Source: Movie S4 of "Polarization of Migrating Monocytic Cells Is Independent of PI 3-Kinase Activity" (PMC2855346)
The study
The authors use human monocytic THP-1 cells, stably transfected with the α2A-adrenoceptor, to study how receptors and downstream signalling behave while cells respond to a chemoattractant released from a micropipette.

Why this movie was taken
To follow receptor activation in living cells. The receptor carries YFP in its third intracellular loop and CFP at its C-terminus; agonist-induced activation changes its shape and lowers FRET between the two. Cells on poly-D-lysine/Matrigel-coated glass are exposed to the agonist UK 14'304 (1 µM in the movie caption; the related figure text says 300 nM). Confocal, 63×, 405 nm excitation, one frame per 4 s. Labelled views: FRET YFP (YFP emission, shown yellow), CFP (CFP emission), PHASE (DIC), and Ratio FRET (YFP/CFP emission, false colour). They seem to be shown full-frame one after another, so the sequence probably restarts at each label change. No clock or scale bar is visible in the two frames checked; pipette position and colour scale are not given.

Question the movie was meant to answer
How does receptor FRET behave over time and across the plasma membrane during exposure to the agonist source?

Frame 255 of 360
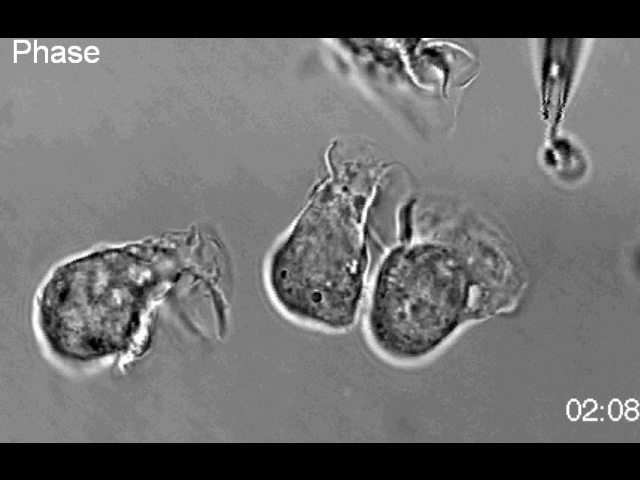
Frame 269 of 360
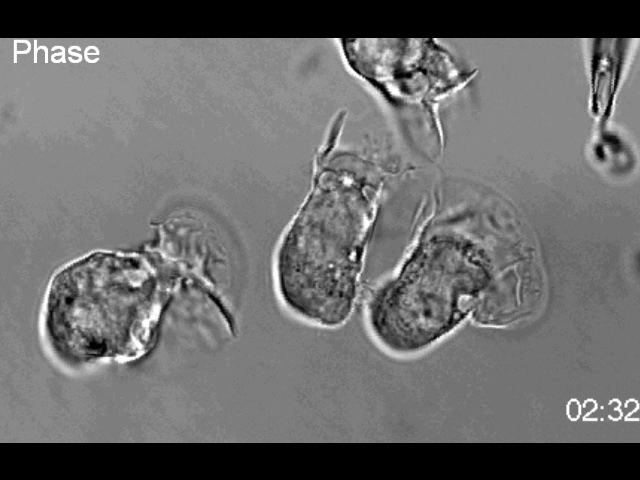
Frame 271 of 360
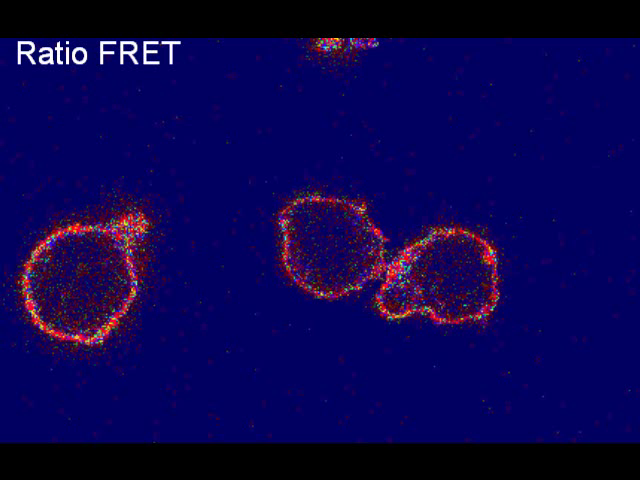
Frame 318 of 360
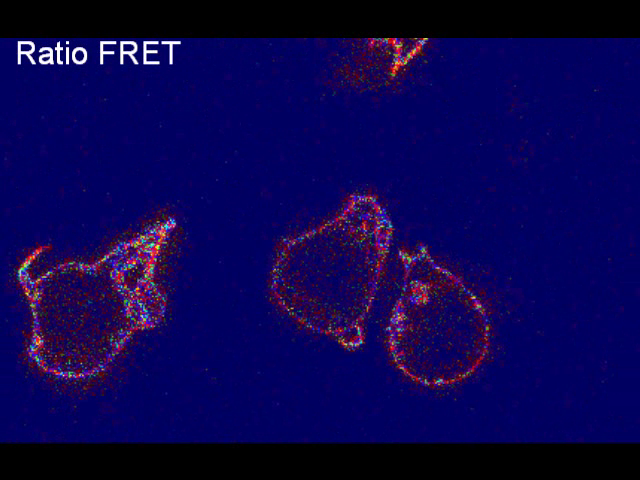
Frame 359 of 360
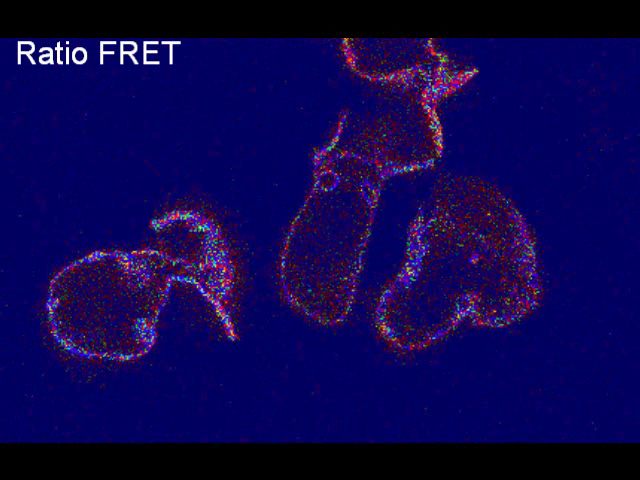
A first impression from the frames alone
No front shows a lower receptor ratio than its rear, and the isolated cell's front is higher. More receptor activation at the front should give a lower YFP/CFP ratio there. In the last ratio image, front and rear are about equal in the middle cell and differ by only about 4% in the right-hand cell. The isolated cell's pipette-facing rim is about 12% higher than its rear (measured in my notes). All three cells nevertheless have one dominant front. This fits direction being set downstream of the receptor, at G protein, Rac or another step, which is inference. A shallow gradient could be hidden by pixel noise, uneven bleaching or CFP-channel haze from the cell body.

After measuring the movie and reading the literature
Receptor signal no lower at cell front
In none of three crawling monocyte-like cells was the receptor ratio, which falls on activation, clearly lower at the front than at the rear, which the authors already reported and plotted; the movie cannot show why, or where direction is decided.

Tests that would settle the cause, a binding-dead sensor or a no-agonist run at the same laser dose, do not exist in this material. What follows is one movie and three cells.

Activation of this receptor lowers YFP/CFP, so a more active front should show a lower ratio. In 0 of 3 cells is it reliably lower. With hand-drawn regions matched for brightness, late front/rear is 1.21 (1.15-1.28) in the isolated cell, 1.01 (0.95-1.10) in the middle cell and 1.01 (0.95-1.08) in the right-hand cell. Automatic thirds give 1.15, 1.11 and 1.08 late, so the two methods disagree about a slight front excess in two cells; neither shows a deficit. Matching is needed because bright pixels have a higher ratio. The movie's colour panel hints at a lower front in the middle cell late, where segmentation is poor. Artificial 5 and 10% decreases are recovered, but a 5% deficit could hide in the intervals. In Movie S3 a similar measure finds PIP3-probe enrichment at the front, clear at 5 of 6 time points.

The paper already says this: at no time did FRET differ between front and rear, and Fig. 7B plots it at three doses with front bars slightly higher. It offers the reason too: pipette agonist far exceeds the sensor's affinity, and differences may be below its detection limit.

Whether direction is therefore set downstream cannot be told here. The ratio falls 24-28%, more than the stated sensor maximum of about 10%. The fall begins before the pipette is visible, though in only 1 of 3 cells is that clear alone. It is fast to about 28 s and nearly flat to 60 s; a 4-5% step near pipette arrival fits better than a line, a kink better still. That fits an agonist response, perhaps with early leakage, and argues against bleaching alone. Yet one cell entering from outside the scan field has a ratio 12-22% higher than each of the others, in 7 of 7 brightness bins, and at 64-100 s was not below their starting level. That suggests an exposure contribution, from one cell. YFP's tendency to bleach is established; the paper says fading was usually small.

The isolated cell's higher front is real in the pixels, in 27 of 27 frames examined, but occurs in one cell, is present at 1.09 before the pipette is visible and exceeds the sensor's range. Haze or uneven exposure is the likelier inference.

Verdict: observation confirmed, already published by the authors; cause untested.

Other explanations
1. Acceptor bleaching or other exposure effects dominate the decline, so near-equality says little about activation (about 30%; part-contribution likelier than sole cause). For: fall beyond sensor range; a fourth cell (n=1) entering from outside the scan field has a ratio 12-22% higher than each of the three, in 7 of 7 brightness bins in both windows. Against: near-plateau at 28-60 s and faster loss at first do not suit steady bleaching; fading stated as usually under 5% per minute; the fourth cell may differ in expression or focus.
2. The isolated cell's higher front is optical or exposure-related (about 75% for that cell). For: 1 of 3 cells; front already 1.09 (1.07-1.12) before the pipette is visible. Against: survives brightness matching; grows with time, and the slope measure goes from 1.00 to 1.18, so constant haze alone is insufficient.
3. Its front receptors are genuinely less active (about 5%). For: 27 of 27 frames above 1. Against: exceeds the sensor's range; no comparable excess in the other two by hand regions.
4. A small true front excess of activation is hidden (about 35%, compatible with the best account). For: the authors allow it; colour panel in the middle cell. Against: late drift is upward at the front in 3 of 3 cells by automatic thirds.

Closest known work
Nearest: PMC2855346, the source (main passages opened): same observation, stated and plotted. Left as new: only one cell's front excess and a caution about the time course, neither established.
PMC4859573 (opened, passages): Dictyostelium model in which a shallow cAMP gradient becomes a steep Ras gradient. Same idea of downstream amplification; another organism, and a model.
PMC12280157 (opened, passages): receptor conformation biosensor reading a ligand gradient between zebrafish cells. Same sensor class; not front against rear in one cell.
PMC5607329 (opened, passages): YFP bleaches easily and unequal bleaching gives false FRET changes. Supports the artefact concern.
PMC3072413 (search abstract only): acceptor-bleaching FRET.
Earlier reports of even receptor distribution are cited by the source but were not opened.

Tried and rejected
- My earlier statement that the ratio shows no step near pipette arrival was wrong and is withdrawn: a 4-5% step or a kink fits better than a line. There is still no detectable step at the pipette's move.
- Bleaching as the sole cause of the decline: not supported by the 28-60 s near-plateau.
- First rim segmentation failed in the middle cell late; hand regions with bootstrap used instead.
- Unmatched ratios rejected because of brightness bias.
- Slope-based ratio unstable in the middle cell late.
- Ratio-panel colour correlates only 0.57-0.61 with recomputed YFP/CFP, so it is secondary.
- Mispaired channels rejected.

